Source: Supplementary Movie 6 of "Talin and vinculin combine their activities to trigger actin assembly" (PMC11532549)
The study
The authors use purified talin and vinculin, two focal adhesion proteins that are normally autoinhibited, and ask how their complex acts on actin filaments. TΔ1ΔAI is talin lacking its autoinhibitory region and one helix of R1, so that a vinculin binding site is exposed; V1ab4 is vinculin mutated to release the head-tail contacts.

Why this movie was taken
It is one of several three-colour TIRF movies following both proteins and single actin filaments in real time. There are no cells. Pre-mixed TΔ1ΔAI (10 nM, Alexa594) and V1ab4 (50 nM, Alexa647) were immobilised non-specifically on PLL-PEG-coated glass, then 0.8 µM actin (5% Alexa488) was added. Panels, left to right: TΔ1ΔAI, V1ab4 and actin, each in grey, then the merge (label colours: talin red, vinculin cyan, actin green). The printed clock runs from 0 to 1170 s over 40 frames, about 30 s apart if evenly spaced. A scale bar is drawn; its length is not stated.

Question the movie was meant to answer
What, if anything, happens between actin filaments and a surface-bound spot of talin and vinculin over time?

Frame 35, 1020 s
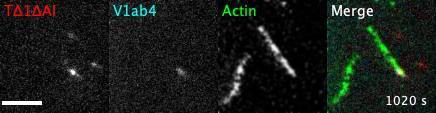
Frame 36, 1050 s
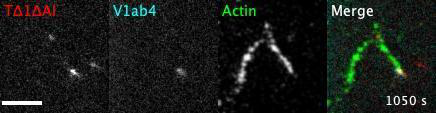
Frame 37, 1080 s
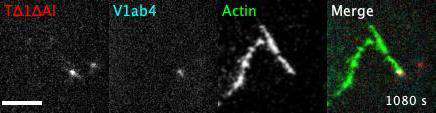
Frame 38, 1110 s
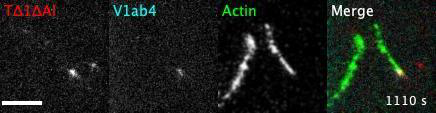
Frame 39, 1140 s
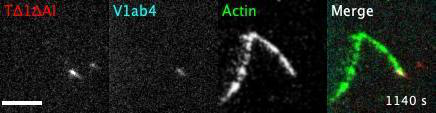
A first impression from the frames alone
The loose filament may be elongating at its near end while the captured filament does not. The notes call this filament's growth unmeasurable because its far end leaves the field. Its brightest segment can serve as an internal mark. By eye, the path from mark to near end goes from about 0.4 scale bar at 1020 s to 0.6 at 1050, 0.7 at 1080, 0.75 at 1110 and over 0.9 at 1140 s, and perhaps 1 at 1170 s, where the mark is harder to identify. That is near the one bar per 200 s quoted from a companion recording. If real, this end is barbed and free, and active actin is still available in this very field while the captured filament stays at about 1.5 bars. This would be an internal control against depletion, stronger than a comparison between movies. The rival readings are that the near part is settling into the TIRF layer, or that the bright patch is not the same patch in each frame.

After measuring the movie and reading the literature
Loose actin filament grows beside an arrested one
Beside an actin filament of constant length tied to a talin-vinculin spot, one loose filament adds new material at one end at normal free fast-end speed, so usable actin had not run out; but the tied filament's spot-facing end was already not growing before it reached the spot.

The question was whether the loose filament in the talin-vinculin capture movie grows at the end facing the captured filament, and whether that gives an internal control against actin running out. There is one filament of each kind, and neither end is marked for polarity, so polarity below is inferred.

The loose filament does grow. Its uneven label serves as a ruler. From 960 to 1170 s the brightest speckle and its neighbours keep their spacing, while their distance to the near end rises from 4.5 to 45.5 px, one scale bar per 207 s. A joint scan of growth speeds peaks at 5.75 px per frame and 0 of 200 shuffled sets match it; applied to the captured filament in the same eight frames it returns 0-0.25 px per frame at both ends. My first version of this scan had an edge fault and was replaced. Free ends in Movies 4 and 5 run at 5.35 and 6.2 px per frame. With the scale inferred from Fig. 4 this is about 8-9 subunits per second, the speed expected of a barbed end, not a pointed one. Settling into the illuminated layer is not fully excluded: the newest stretch is dim in two of eight frames.

So actin able to polymerise was present in this field, and depletion does not explain this captured filament's constant length over those 210 s. That part of the interpretation holds.

The stronger use, as proof that the spot arrests growth, does not follow. In the four frames before contact the captured filament's spot-facing end already shows no growth: the joint fit is best at zero (r 0.84, against -0.06 for normal growth; p = 0.001), although only one frame is convincing alone. Its visible lengthening, 32 to 64 px, is at the opposite end and goes on for about 90 s after contact. Sharp tips and speed suggest growth there; gradual brightening, sudden arrival and later constancy suggest a filament of fixed length coming into view. The far-end speckles do not decide, and I lean slightly to the second.

The paper labels the spot-facing end barbed. That can stand if the end arrived already capped, but this movie does not show a growing end being stopped by the spot. Fig. 4C crops out the loose filament, and the passages read do not discuss it. Free barbed-end growth and pauses are reported elsewhere in the paper, so the growth itself is ordinary. The caveat on this single capture example is the more useful result, and the uncropped raw data could settle it.

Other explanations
1. Loose near part settling into the TIRF layer, about 8%. For: new stretch dim in frames 35-36 (48-58, later about 120-190). Against: sharp tip in the other six frames (0-2.5 px); steady speed equal to free ends in Movies 4 and 5.
2. Bright patch moves or is a different patch, <3%: many speckles move together relative to the tip.
3. Whole-filament sliding: real, but does not change speckle-to-tip distance.
4. End-joining or overlap, <3%: gap reappears in frames 38 and 40, no jump.
5. Growing near end is pointed, <2%: over 20 times too fast.

Captured filament's visible lengthening at its far end, 420-630 s: (a) far end grew, then stopped, about 40%; (b) a filament of fixed length coming down into the layer, about 60%. For (a): sharp tip (1-3.5 px), speed 5.0 px per frame. For (b): sudden appearance at frame 15, constant length later, and the far stretch at 35-42 px brightens gradually from 101 and 90 (frames 18-19) to 157-173 (frames 22-24). Far-end speckle match to later frames is inconsistent (0.02, -0.33, 0.93, 0.40, 0.67, 0.53, 0.14), so it decides nothing.

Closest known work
Nearest opened: PMC11532549 (source). Same: talin-vinculin pauses, and free barbed ends growing between pauses with plotted rates. Left as new: the measured growth of the cropped-out loose filament beside the captured one, and the stillness of the captured end before contact.
PMC4375888 (opened at passages): TIRF elongation rates at both ends, fiduciary marks used to correct filament sliding. Same method and rate constants; no talin-vinculin.
PMC4660045 and PMC10326068 (abstracts only, not opened): arrest by capping protein.
Searches: checks.

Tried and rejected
Total in-field length of the loose filament: it slides and leaves the field. Pairwise matching alone: too permissive. Speed scan without masking: runs past profile ends and gave a false 8.25 px per frame for the captured filament; replaced by the masked scan. First tip tracker for Movies 4 and 5: failed in Movie 4, replaced by row-onset fits; the lower Movie 5 stretch had only 3 rows and was dropped. Far-end speckle and brightness test of growth against settling in the captured filament: undecided, leaning to settling. Loose filament as a continuation of the captured one: rejected, the captured tip projects past the meeting point in frames 36-37 and they separate in 38 and 40.

